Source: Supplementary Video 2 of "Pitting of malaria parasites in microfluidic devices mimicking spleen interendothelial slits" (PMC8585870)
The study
The authors built two microfluidic devices with rows of square columns separated by narrow slits, imitating the interendothelial slits of the human spleen. They pass human red blood cells, uninfected or infected with cultured Plasmodium falciparum 3D7 (mainly ring stages), through them and test what mechanical squeezing alone does to the cells and parasites, with no phagocytic cells present.

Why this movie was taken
It is the live view of infected blood in device model 2, at 10 x 10 µm columns with 2 µm slits; the other movie shows model 1. Single greyscale view, described as light microscopy, from a laser scanning confocal microscope with a 25x water objective; no fluorescent marker is mentioned for the movies. The pale, dark-edged squares are columns and the gaps between them slits. The paper identifies infected cells by hemozoin, seen as a dark dot inside the cell. Flow in the experiments was 5 µl/min at room temperature. Original recordings were about 10 s long, but this file was edited and its playback speed is not given; no clock or scale bar.

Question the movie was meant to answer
What happens to an infected red blood cell, and to the parasite inside it, at a 2 µm slit?

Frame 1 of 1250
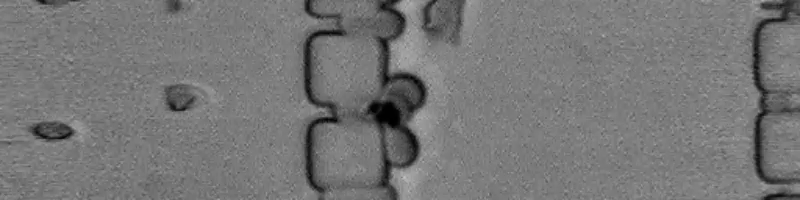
The system is a stripped-down spleen filter: red cells carried by flow meet 10 µm columns separated by 2 µm slits, with no macrophages present, so only mechanics can act. A healthy red cell passes such a gap because it has more membrane than its volume needs and a spectrin skeleton that lets it fold and recover. *P. falciparum* is known from other work to reduce this reserve and stiffen the host membrane, and the parasite with its hemozoin crystals adds a body that cannot easily be squeezed. The experiment asks whether the cell then passes, jams, breaks, or loses its parasite.

The system is already loaded. Two small, compact cells lie free in the channel on one side of the column row, while on the other side rounded cell bodies press against the slit mouths. At the central slit, two lobes about half a column wide flank a very dark mass at the opening. The mass is probably hemozoin, though at roughly 3 µm it is large for a ring-stage parasite, so a more mature parasite, a pigment clump or trapped debris is possible. One folded cell or two adherent cells would both fit, and a still frame cannot show whether they are entering or leaving.

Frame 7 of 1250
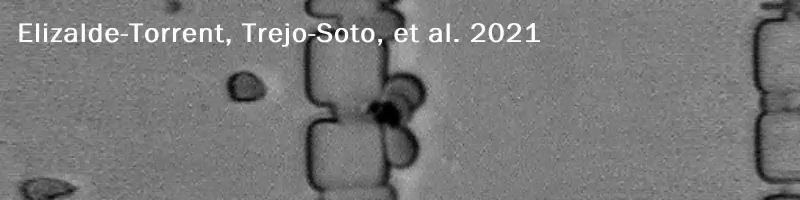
The carrier fluid is moving while the cells at the slits hold their places, so they are lodged or stuck there rather than part of the free stream. The ragged cell beyond the column row leaves the view, and the two free cells appear at new positions with new outlines, either the same cells tumbling or others replacing them. Meanwhile both lobes and the dark mass at the central slit keep their shape and position, as does the cell body at the neighbouring slit.

Pressure on the lobes against a parasite or pigment body too large for the opening could hold them, as could adhesion to the column wall. The lobes lie flattened along the column face, which hints at flow pushing them toward the free cells' side, but the direction is unproven. So brief a stretch says little about how long the jam lasts.

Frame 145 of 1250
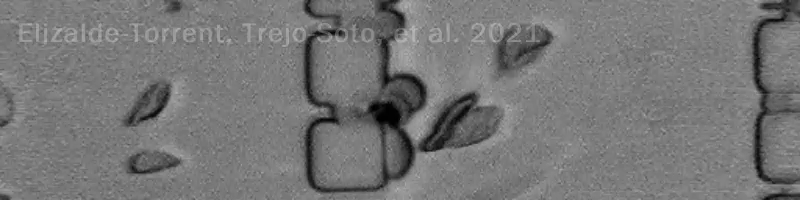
The jam at the central slit outlasts a steady traffic of red cells: the free cells keep changing in number, place and outline while the dark mass stays at the slit mouth. Flow therefore continues past it.

The jam is not rigid, though. Early on both lobes round up and then partly relax, with no neighbour touching them, so a passing change in flow or pressure is likely. Later the cell in the slit beside the second lobe's column disappears, leaving the column's edge clear. From then on that lobe lengthens from a rounded bulge about 5 µm long into a half-disc of about 7 µm lying along most of its column face. Losing the neighbour may have freed space or redirected flow, and adhesion could also help the lobe spread. So this membrane still deforms while the dark body does not move through, which fits the body as the obstacle but does not prove it.

Near the end a thread lies along the newly cleared opening and shows on both sides of the row, probably a red cell stretched in transit. Folded, tapered cells then appear on the lobes' side, probably arriving.

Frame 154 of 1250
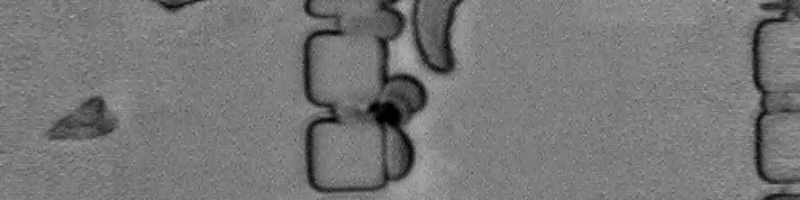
The central slit stays blocked by the lodged body while other red cells are carried past it. The folded pair beside the jam is gone almost at once, yet the dark mass and both membrane lobes keep their places and outlines, so the lobe that spread earlier has settled into a stable shape, probably where flow, membrane tension and wall contact balance.

A cell then comes up beside the neighbouring slit's lodged cell, bent into a smooth crescent. That bend, without visible rupture, suggests a pliable membrane probably shaped by the flow diverging around blocked openings. It may have slowed there, but it has not entered a slit.

The free cells on both sides are replaced or displaced so far between views that none can be followed, so their positions do not give the direction of flow, and no cell is seen in a slit in transit here.

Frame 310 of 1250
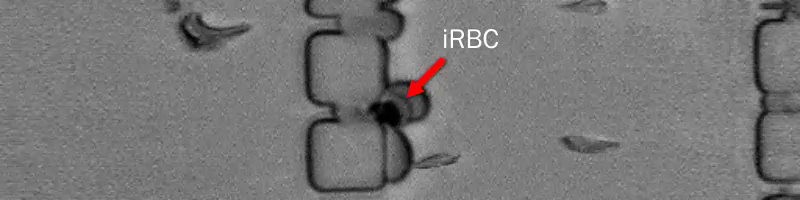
The infected cell stays caught at its slit while the row still lets other red cells through. The authors now label the lobe next to the dark mass as the infected cell (iRBC), which supports reading that mass as hemozoin. It does not settle whether the half-disc lobe belongs to the same cell.

The opening at the far edge of the half-disc's column, cleared earlier, now works as a bypass. Red cells are repeatedly drawn there into long ribbons that show on both sides of the row, in about ten separate views, often with a broader body still upstream, and between these the opening is empty. This is good evidence for successive transits, although motion during the scan may exaggerate the length. A pliable membrane can narrow that way, whereas the pigment body remains outside its slit.

Other cells briefly lie against the infected lobe and leave without freeing it. The lobe itself creeps about 0.7 µm toward the half-disc over the interval, as if pivoting on the fixed pigment, with changing local flow a likely cause. Neither rupture nor parasite release is visible.

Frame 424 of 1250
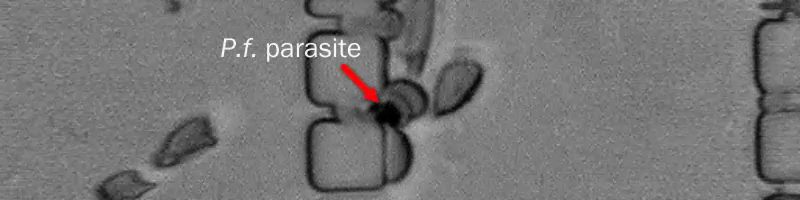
The infected cell remains jammed while uninfected-looking cells use a neighbouring opening. The authors now label the dark mass itself as the *P. falciparum* parasite, which strengthens the view that it is the obstacle, though a label cannot separate the living parasite from its pigment. The mass and both lobes hold station throughout, with no progressive squeezing, rupture or release. A curved line persists inside the infected cell's lobe, possibly a membrane fold.

At the far edge of the half-disc's column, a thin ribbon emerges toward the far side, and later another lies along that edge with a tapered body on the lobes' side. Repeated events make transit through this opening more convincing, although two cells could produce the second view. Broader cells then appear beyond the row, consistent with shape recovery after squeezing, but scanning distorts moving cells and none can be followed across. One broad cell finally comes right beside the jam; it is not seen entering the blocked slit.

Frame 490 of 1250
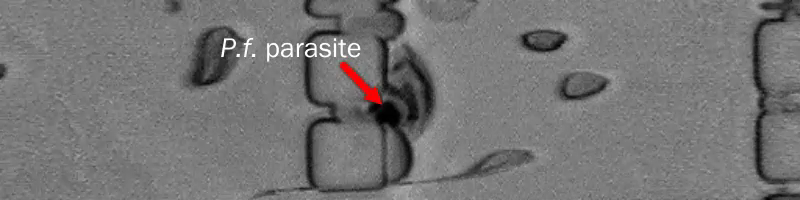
The parasite-bearing cell keeps its slit blocked even when no other cells push on it. At one point the nearby channel is almost empty, yet the dark mass and both lobes hold unchanged, so crowding is not needed to maintain the jam; fluid pressure, adhesion or wedging of the parasite body could each suffice.

The opening beyond the half-disc's column remains a working bypass. Ribbons lie along it early on, and finally a tapered body on the lobes' side continues as a thread past the column to the far side. This is another clear link across the row, but it spans over three column widths, too long to trust for one red cell: scanning during motion may stretch it, or two cells may be in line.

At the end, layered arcs abruptly surround the infected lobe. A newly arrived cell is probably folding over it, though sudden deformation of the lobe itself is possible. The parasite body has not moved, and no release is visible.

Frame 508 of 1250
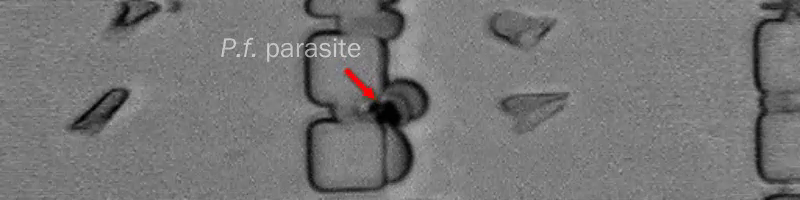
The infected cell sheds a passing neighbour without being dislodged. The layered arcs around its lobe are gone at the next view, leaving the same rounded outline and internal curved line as before. A red cell briefly draped over it and carried off by flow is now the likelier reading, because similar arcs later appear and vanish beside the neighbouring slit's lodged cell. A brief stretch and elastic recoil of the lobe remains possible. Either way, neither the encounter nor the continuing flow pushes the parasite body through, and neither visibly ruptures the host cell.

The bypass beyond the half-disc's column serves a series of cells. Tapered bodies with threads reaching the far side recur, interrupted once by a ribbon without its broad trailing body, and the opening is empty at the end. This favours several short transits over one long-stuck cell. Broad cells on the far side fit shape recovery, though none can be tracked through.

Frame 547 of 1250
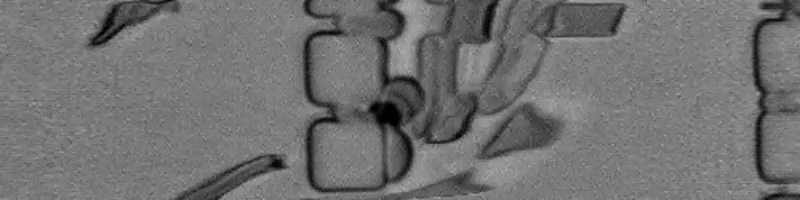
The infected cell keeps its slit blocked as the traffic beside it swings from almost none to a crowd. The channel on the lobes' side empties, then a group of red cells suddenly arrives, some overlapping and reaching right up to the infected lobe. The parasite body and the half-disc hold their places. The infected lobe ends perhaps slightly closer to its column, too small a shift to call a response. So neither lack of neighbours nor this brief crowding dislodges the parasite, though how hard the cells press is unknown.

The crowd is drawn into long bodies slanting along the row toward the bypass beyond the half-disc's column, where threads continue to appear. With two neighbouring slits occupied, flow is probably converging on that opening. The stretched, blunt-ended outlines are partly scan distortion, so they cannot measure deformation. A long, folded cell on the far side may have just emerged, but its transit is not seen. No rupture or parasite release is visible.

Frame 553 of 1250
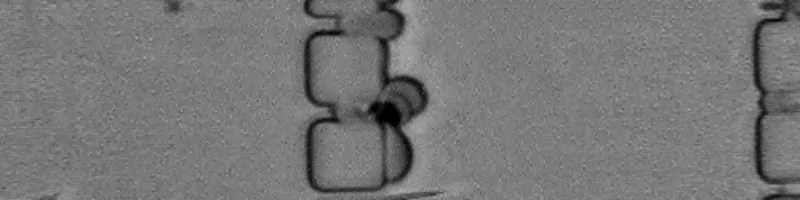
The infected cell outlasts the crowd: all the red cells beside it are gone within a few frames, but the parasite body stays at the slit mouth and the half-disc lobe keeps its shape. Only a thin, tapered sliver remains at the bypass beyond the half-disc's column, probably the tail of the last cell leaving. How the others left is not seen, but cells that clear this quickly were being carried by flow, not building a second jam behind the first.

With the neighbours gone, the infected lobe bulges outward again by perhaps half a micrometre. This makes the slight inward shift I dismissed earlier a little more believable as compression by the crowd, followed by elastic recoil, although a change in local flow or a small pivot around the parasite would look the same. If so, the host membrane still yields and recovers while the parasite body stays wedged. No rupture or release is visible.

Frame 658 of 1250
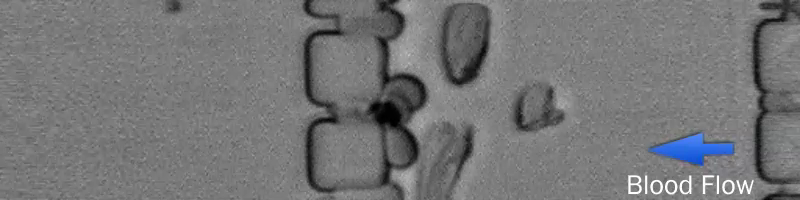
The infected cell stays wedged at its slit, but flow around it changes because the bypass beyond the half-disc's column has become occupied. The opening is clear while the channel is almost empty; then a rounded cell body appears at its mouth and remains there through the last views.

As this happens, the half-disc lobe shortens from most of its column face into a rounder bulge beside the parasite. This reverses the earlier spreading, which came when the cell at that opening disappeared. A gap remains between the lobe and the new cell, so direct pushing is less likely than my other suggestion, redirected flow: an open bypass probably draws the membrane along the column, and plugging it lets the lobe recoil.

The authors' arrow now confirms that flow presses the lobes against the row. Newly arriving red cells stay broad or lie along the row, perhaps because flow there is slower or diverted. The parasite body stays at the slit mouth, without visible release.

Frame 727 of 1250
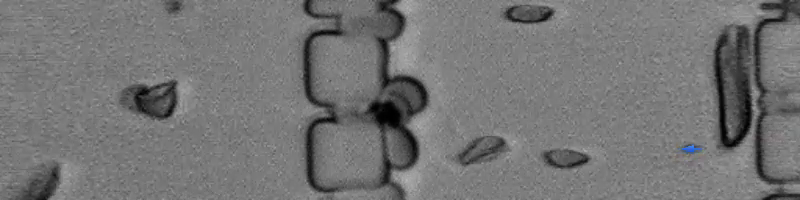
The infected cell remains wedged, and the half-disc lobe keeps its shortened, rounder shape for as long as a cell body occupies the former bypass. That pairing supports redirected flow as the cause of the recoil, though one sustained occupation cannot prove it. A tapered red cell lies beside the half-disc and is gone by the next view, without displacing the lobe or the parasite body.

Red cells keep appearing downstream although all three visible openings hold cells, so they probably crossed through slits out of view; passage around an occupied slit is less likely but possible. Broad downstream cells are therefore weaker evidence for recovery after using this particular bypass than I suggested earlier.

At the end, a long body lies along the exit face of the upstream row. At about one and a half column widths, it may be a red cell drifting sideways and stretched by scanning, or two cells in line; its emergence is not seen. No parasite release is visible.

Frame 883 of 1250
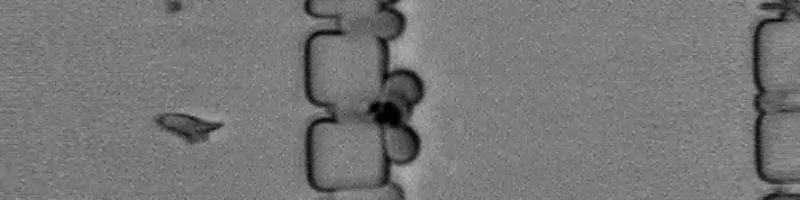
The infected cell stays jammed for most of the interval, then changes shape near the end without coming free. Its lobe, steady through repeated close passes by other red cells, rounds up over several views and shifts about 2 µm along its column away from the slit, exposing a short grey segment between it and the parasite body. The curved line inside the lobe may therefore have marked a fold or two overlapping parts, now pulled apart. The new shape then holds through the last views, so it is not a one-view flicker. The dark mass remains at the slit mouth.

The half-disc rounds up at the same time, while the lobe at the neighbouring slit does not visibly change. This points to a rearrangement within this complex, such as slipping, rotation or recoil of tensed membrane, rather than a pressure drop along the whole row, though pressure is not measured. The nearby channel is empty for most of the change, so direct pushing is unlikely. The former bypass is occupied throughout, so plugging it cannot explain this second rounding. Neither membrane rupture nor parasite release is visible.

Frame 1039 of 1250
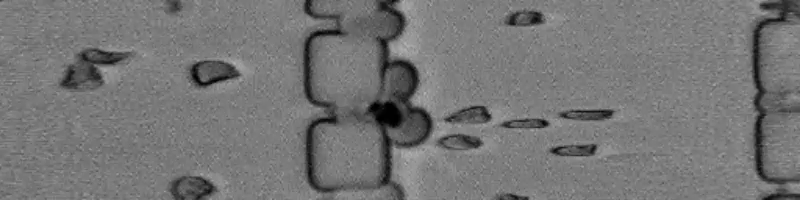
The infected cell rearranges slowly around its wedged parasite but does not come free. The rounded lobes keep changing in small steps while the channel beside them is almost empty, and the change goes on after a crowd of red cells arrives. Crowding therefore did not start it. By the end, the infected lobe is narrower and flatter against its column, while the half-disc has moved over 1 µm toward the slit and bulges about 1.5 µm farther into the channel. The parasite body stays compact at the mouth.

Opposite changes in the two lobes would fit one cell redistributing its contents around the parasite, but rotation, or two cells sliding past each other, could look the same. The neighbouring slit's lodged cell keeps its shape, so the cause is probably local to this slit; no pressure was measured.

Slender cells finally line up near the jam, but none is seen entering. Downstream traffic continues with the visible openings still occupied. No rupture or parasite release is visible.

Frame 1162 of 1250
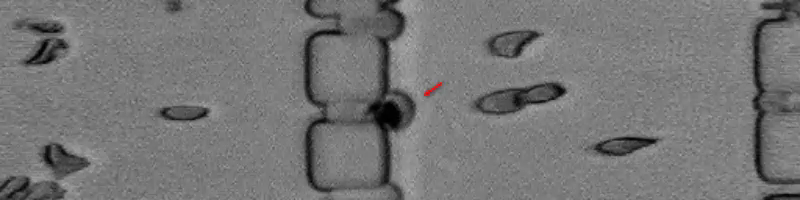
The infected cell finally leaves through the slit, and the dark body stays behind. For most of the interval red cells pass without effect. The two lobes then round up and separate, and the dark mass parts into two pieces, one in the slit mouth and one between the lobes. Next both lobes shrink together as a bulge about 4 µm wide swells from the downstream end of the slit. By the following view lobes, grey slit contents and bulge are all gone, and only the compact dark mass remains at the mouth of a clear slit. Loss upstream matched by a bulge downstream is strong evidence that flow drew the soft cell material through and left the rigid body, as in pitting. Lobes draining together favour a single host cell, though two cells leaving together remain possible.

Almost at once a rounded body about 5 µm across covers the dark mass and grey material fills the slit again. Since both were clear just before, this is probably another red cell caught on the captured body, not a remnant of the first, unless editing changed the order. The authors' arrow points there. The first cell cannot be identified downstream, so whether it resealed or burst is unknown.

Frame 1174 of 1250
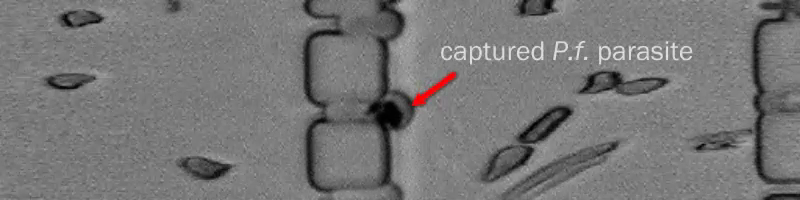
The captured dark body still sits at the slit mouth and now holds a second cell there. The rounded body beside the dark mass and the grey material in the slit change little as the channel empties to a single nearby cell and refills, so this cell is lodged and not merely passing.

The authors now call the dark body the "captured" parasite, which matches the earlier departure of its host through this slit. In the spleen, removal of particles from red cells without destroying the cells is known as pitting (PMC5324257); here no macrophage is present to pull. The cell now at the slit probably has one end drawn into the gap and the other upstream, with the dark body narrowing the entrance. Whether the dark body lies outside this cell's membrane cannot be resolved.

A two-lobed body about 9 µm long appears downstream, nearly opposite this slit, then is gone. Two ordinary red cells side by side would fit, and nothing links it to the cell that left earlier.

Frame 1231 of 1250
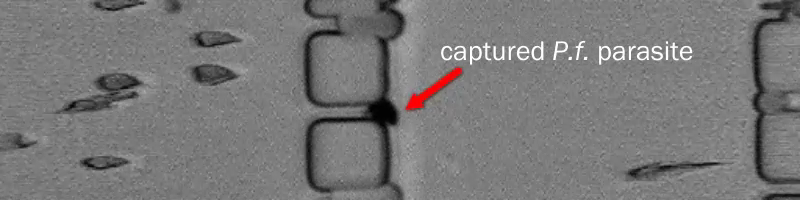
The second cell now leaves through the slit, and the captured parasite body again stays behind. The rounded part beside the dark mass holds at first, then shrinks while the dark mass opens into two pieces around it. The upstream part then disappears as the grey material swells out about 1.5 µm beyond the downstream end of the slit. By the next view the slit is clear and the compact dark mass, about 3 µm across, sits at its mouth, where it stays through the remaining views while red cells appear downstream.

This repeats the earlier passage: flow probably draws a pliable cell through a gap that the dark body cannot enter. It also shows that the captured body slows a following cell without sealing the slit for good. The dark pieces probably part to either side of the cell's neck and close again once it has gone, which suggests a loose or divided body and not one solid particle.

The departed cell cannot be followed, so whether it stayed intact is unknown. A thin membrane may still coat the captured body, and its viability cannot be judged.

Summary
The row acts as a mechanical sieve: flow pulls red cells toward 2 µm slits, pliable ones deform, and a body that cannot narrow stays behind. No clock or playback speed is given, so times are frame numbers. From frame 1 to 1144, the labelled infected cell is held with a dark parasite/pigment body at the slit mouth, lobes upstream and grey material in the slit. Other red cells stream by, many drawn through a neighbouring opening while it is clear (about 97–620). One lobe spreads when that opening clears and shortens when it refills; both lobes round at about 853–874, then rearrange slowly to about 1120. At 1147 both lobes shrink as a bulge forms downstream, and at 1153 the slit is clear and the dark mass is left alone. By 1156 what is probably a second red cell is caught on it. That cell bulges out downstream at 1204 and is gone by 1210, and the compact dark mass stays to the end. Probably, flow drew the host cell through and left the rigid body.

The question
The movie answers it partly. The infected cell jams, its soft part leaves (1147–1153), and the dark body stays at the slit mouth, with no phagocyte present. This supports purely mechanical pitting; in the companion model 1 movie a grey cell body likewise leaves a dark dot behind and travels down the slit. Two limits matter. The dark mass is already at the mouth in frame 1, so its arrival inside this cell is not seen, and the second cell (1156–1207) looks much the same while held by a mass captured earlier. The movie therefore cannot by itself prove that the mass came from the first cell. Nor does it show whether either cell resealed, burst or lost hemoglobin, or whether the parasite is alive, still membrane-coated, or mostly pigment; at roughly 3 µm, the mass is large for a ring stage.

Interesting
First, the cell at the neighbouring slit stays lodged throughout, hardly changing shape and without visible pigment. It could be a stiffened uninfected cell, a pigment-free young infection, or one stuck to the wall. In bead filters about half of ring-infected and 4% of uninfected cultured cells were retained (PMC3610737), so either is possible. Staining parasite DNA, comparing blood never exposed to parasites, and varying wall coating would separate these.

Second, the half-disc lobe is about 7 µm long while the adjacent opening is clear and under 6 µm just before and after, changing as the occupant leaves (97) and as one arrives (about 620–628). Blocked slits may redistribute forces on neighbouring cells. I am fairly sure of the association, less of the cause, and the lobe also changes at 34–50 and from about 853 with that opening occupied. Plugging single slits with beads while tracking flow tracers would test it.

Third, a long hold and then a short one each end in abrupt passage without an obvious trigger, and the captured mass parts into two pieces before each. Opening of the mass around the cell's neck may let the membrane slip through; a pressure fluctuation could also do it. Confidence is low from two passages at one slit in an edited file. Many captures at controlled pressure, with labelled host and parasite membranes, would show where the cell separates, whether it reseals, and whether captured bodies hold up later cells.

